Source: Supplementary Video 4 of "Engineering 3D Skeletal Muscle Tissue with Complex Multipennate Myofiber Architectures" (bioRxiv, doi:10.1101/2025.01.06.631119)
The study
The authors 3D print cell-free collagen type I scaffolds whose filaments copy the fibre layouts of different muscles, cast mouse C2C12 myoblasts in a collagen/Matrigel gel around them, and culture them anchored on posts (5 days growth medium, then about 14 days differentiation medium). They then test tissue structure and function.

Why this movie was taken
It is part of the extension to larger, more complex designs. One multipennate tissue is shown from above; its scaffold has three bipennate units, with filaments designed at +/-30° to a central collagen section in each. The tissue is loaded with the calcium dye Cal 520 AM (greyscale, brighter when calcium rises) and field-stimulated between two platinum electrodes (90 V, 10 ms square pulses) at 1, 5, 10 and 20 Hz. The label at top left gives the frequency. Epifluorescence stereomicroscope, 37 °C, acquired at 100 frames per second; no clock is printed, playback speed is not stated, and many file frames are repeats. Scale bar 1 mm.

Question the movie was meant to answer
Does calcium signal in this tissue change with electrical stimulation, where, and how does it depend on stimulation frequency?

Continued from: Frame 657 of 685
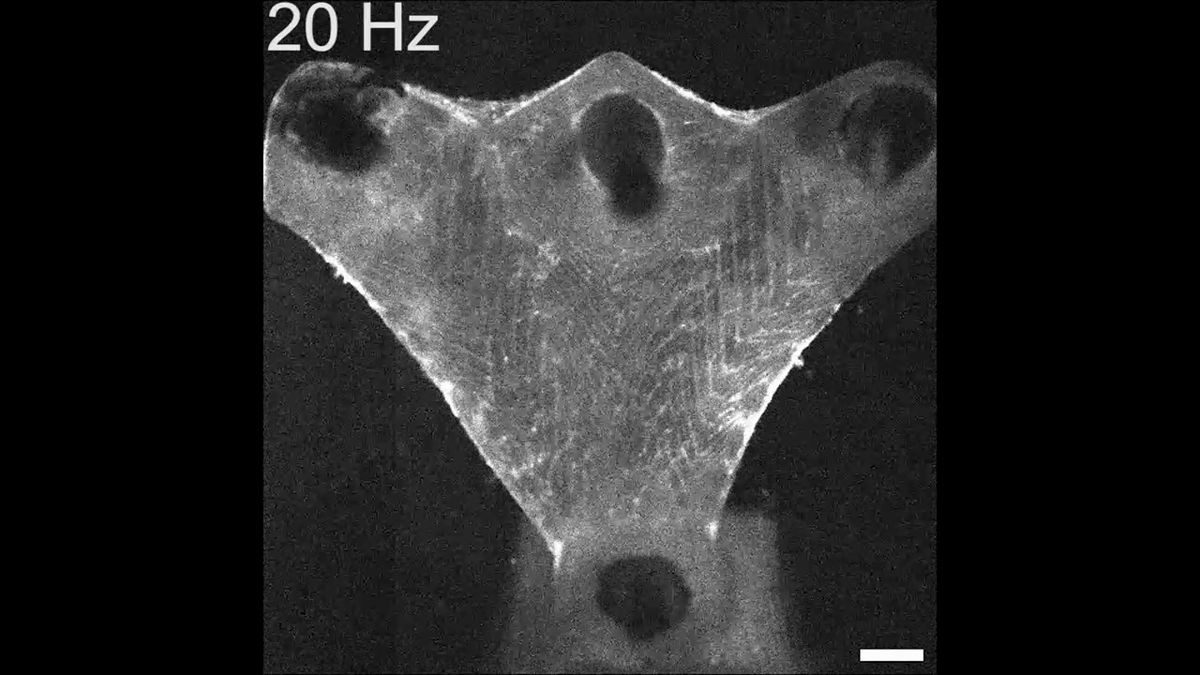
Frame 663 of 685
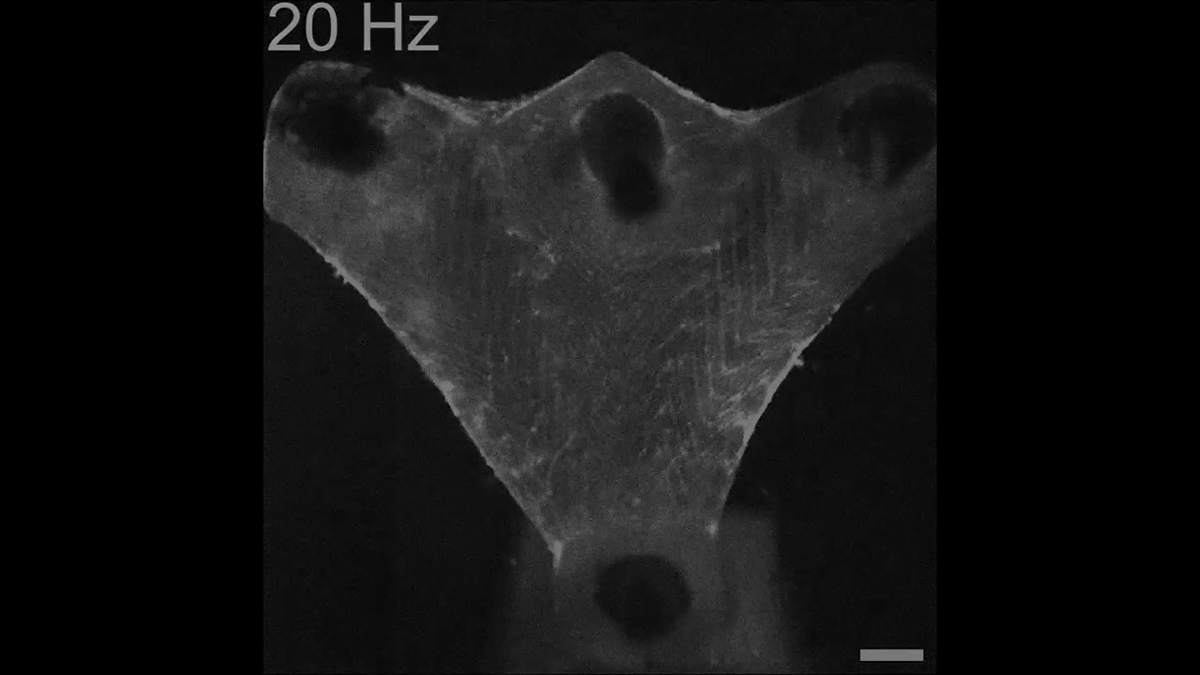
The tissue's myotubes still hold their 20 Hz calcium plateau as the clip closes, and the overall darkening is an editing fade, since the label and scale bar dim with it. Measured against the unlabelled chamber beside the tissue, the centre stays at about the level it had before the fade, still above its pre-pulse level, so there is no sign that pacing has stopped. The central chevrons are somewhat harder to see only because the image is darker and its grain has changed.

The long fibre near the lower post keeps the low signal it had before the fade. A myotube that responds weakly rather than in separate flashes fits reduced release per pulse, or missed pulses, better than spontaneous firing.

Oblique fibres beside the brightest margin remain the most distinct, consistent with sustained calcium there, though high dye signal could contribute. The margin tag stays drawn outward by about 35 µm, so the tissue is still contracted when the recording ends.

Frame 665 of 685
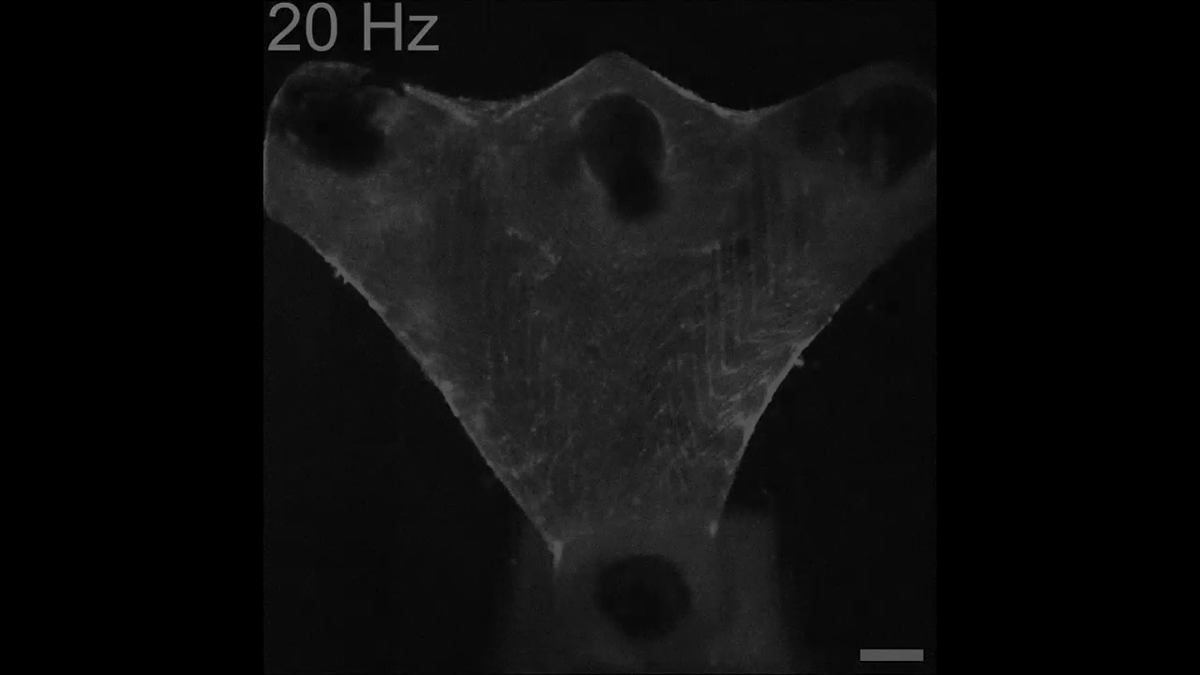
The tissue shows no clear new calcium event over these two file frames. Nearly everything dims together with the label and scale bar, so the editing fade, not SERCA clearance, explains the loss of signal.

Against that falling background, steep myotubes on the brightest-margin flank and the oblique ones meeting them still form distinct chevrons, and the kinked cell beneath the upper central post remains faintly visible. Relative to the chamber beside the tissue, the centre has not lost signal either, although its chevrons are weak to the eye. Calcium is therefore probably still raised across the sheet, most clearly beside the brightest margin, and nothing suggests that clearance after the last pulse has begun.

The margin and its tag stay in place, which here means still displaced outward by about 35 µm. A relaxing tissue should let the tag return within a few file frames, as it did after each 1 Hz twitch, so the held position is the better evidence that stimulation and tetanic contraction continue.

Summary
This anchored sheet of C2C12-derived myotubes turns field pulses into cytosolic calcium transients and contraction, probably by depolarisation, Cav1.1-RyR1 release and SERCA clearance. Before pacing takes hold (frames 81-91), single myotubes fire at different times. At 1 Hz, the tissue responds together at frames 93, 123, 153, 183 and 213, exactly 30 frames apart, clearing most signal within about five file frames; each response brings a twitch that shifts one free margin by about 20 µm. Local firing continues in between, timed by the pulse.

At 5 Hz (about 241-373), some twenty-two separate transients follow one another every 6.3 frames and clear almost fully, each with a twitch. The 10 Hz clip opens quietly, then the tissue lights within two frames (409-411), holds a nearly fused plateau for about 30 frames, and breaks into a deepening ripple. The 20 Hz clip also opens quietly; from 563-565 calcium rises to a fused plateau that sinks by roughly half, then holds to the end. Contraction summates at 10 Hz and is held at 20 Hz.

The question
Calcium signal clearly changes with stimulation, together on both flanks, beneath the upper central post and along the margins. Oblique myotubes beside one lower margin and parts of the upper margin respond most; areas around posts and the lower centre respond weakly. Responses are separate at 1 and 5 Hz, ripple at 10 Hz and fuse at 20 Hz, so the tissue approaches tetanus. Spacing supports one response per pulse at 1 Hz and, if playback is real time as the 30-frame 1 Hz interval implies, at 5 Hz. At 10 Hz the ripple's shape fits one per pulse, but reading every second frame leaves every-second-pulse following possible; at 20 Hz single releases are not resolved. Margin displacement grows from about 20 µm at 1 Hz to 25-30 at 5 Hz and about 60 at 10 Hz, easing to about 40; at 20 Hz it is held near 40. Changed contrast between clips and the altered tissue at 20 Hz prevent comparing calcium amplitude or resting level.

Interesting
1. Between 1 Hz pulses, myotubes fire on their own clocks, restarted by each pulse: a 2-3 mm oblique patch every 8 frames or so, the kinked cell 10-12 frames after the peak and steep fibres at 14. The patch flashes as a unit, fades over the 1 Hz clip and is silent at the quiet starts of the 10 and 20 Hz clips. Confidence: high for the locking, low for the mechanism (pacemaker myotubes or local coupling). Test with omitted or shifted pulses, tetrodotoxin and a gap-junction blocker.

2. Regions tire differently. Late in the 10 Hz clip, the flank opposite the brightest margin and the lower centre respond at less than half their early strength, while oblique fibres beside the brightest margin keep most of theirs and clear incompletely. At 20 Hz the same regions lose most. Maturity, store refilling, field direction or dye loading could explain this. Confidence: moderate for the pattern, low for the cause. Test with rotated electrodes, ratiometric imaging, and SERCA and myosin staining.

3. Contraction outlasts the early calcium peak: at 20 Hz the margins stay displaced although calcium has fallen by about half. Force may saturate at modest calcium, or the dye may not report it linearly. Confidence: moderate for the observation, low for the cause. Test with post-force measurement. The margin opposite the brightest one lies about 0.1 mm further inward after the 1 Hz clip, and a corner rim and post collar look damaged at 20 Hz, so tension should be measured between clips.

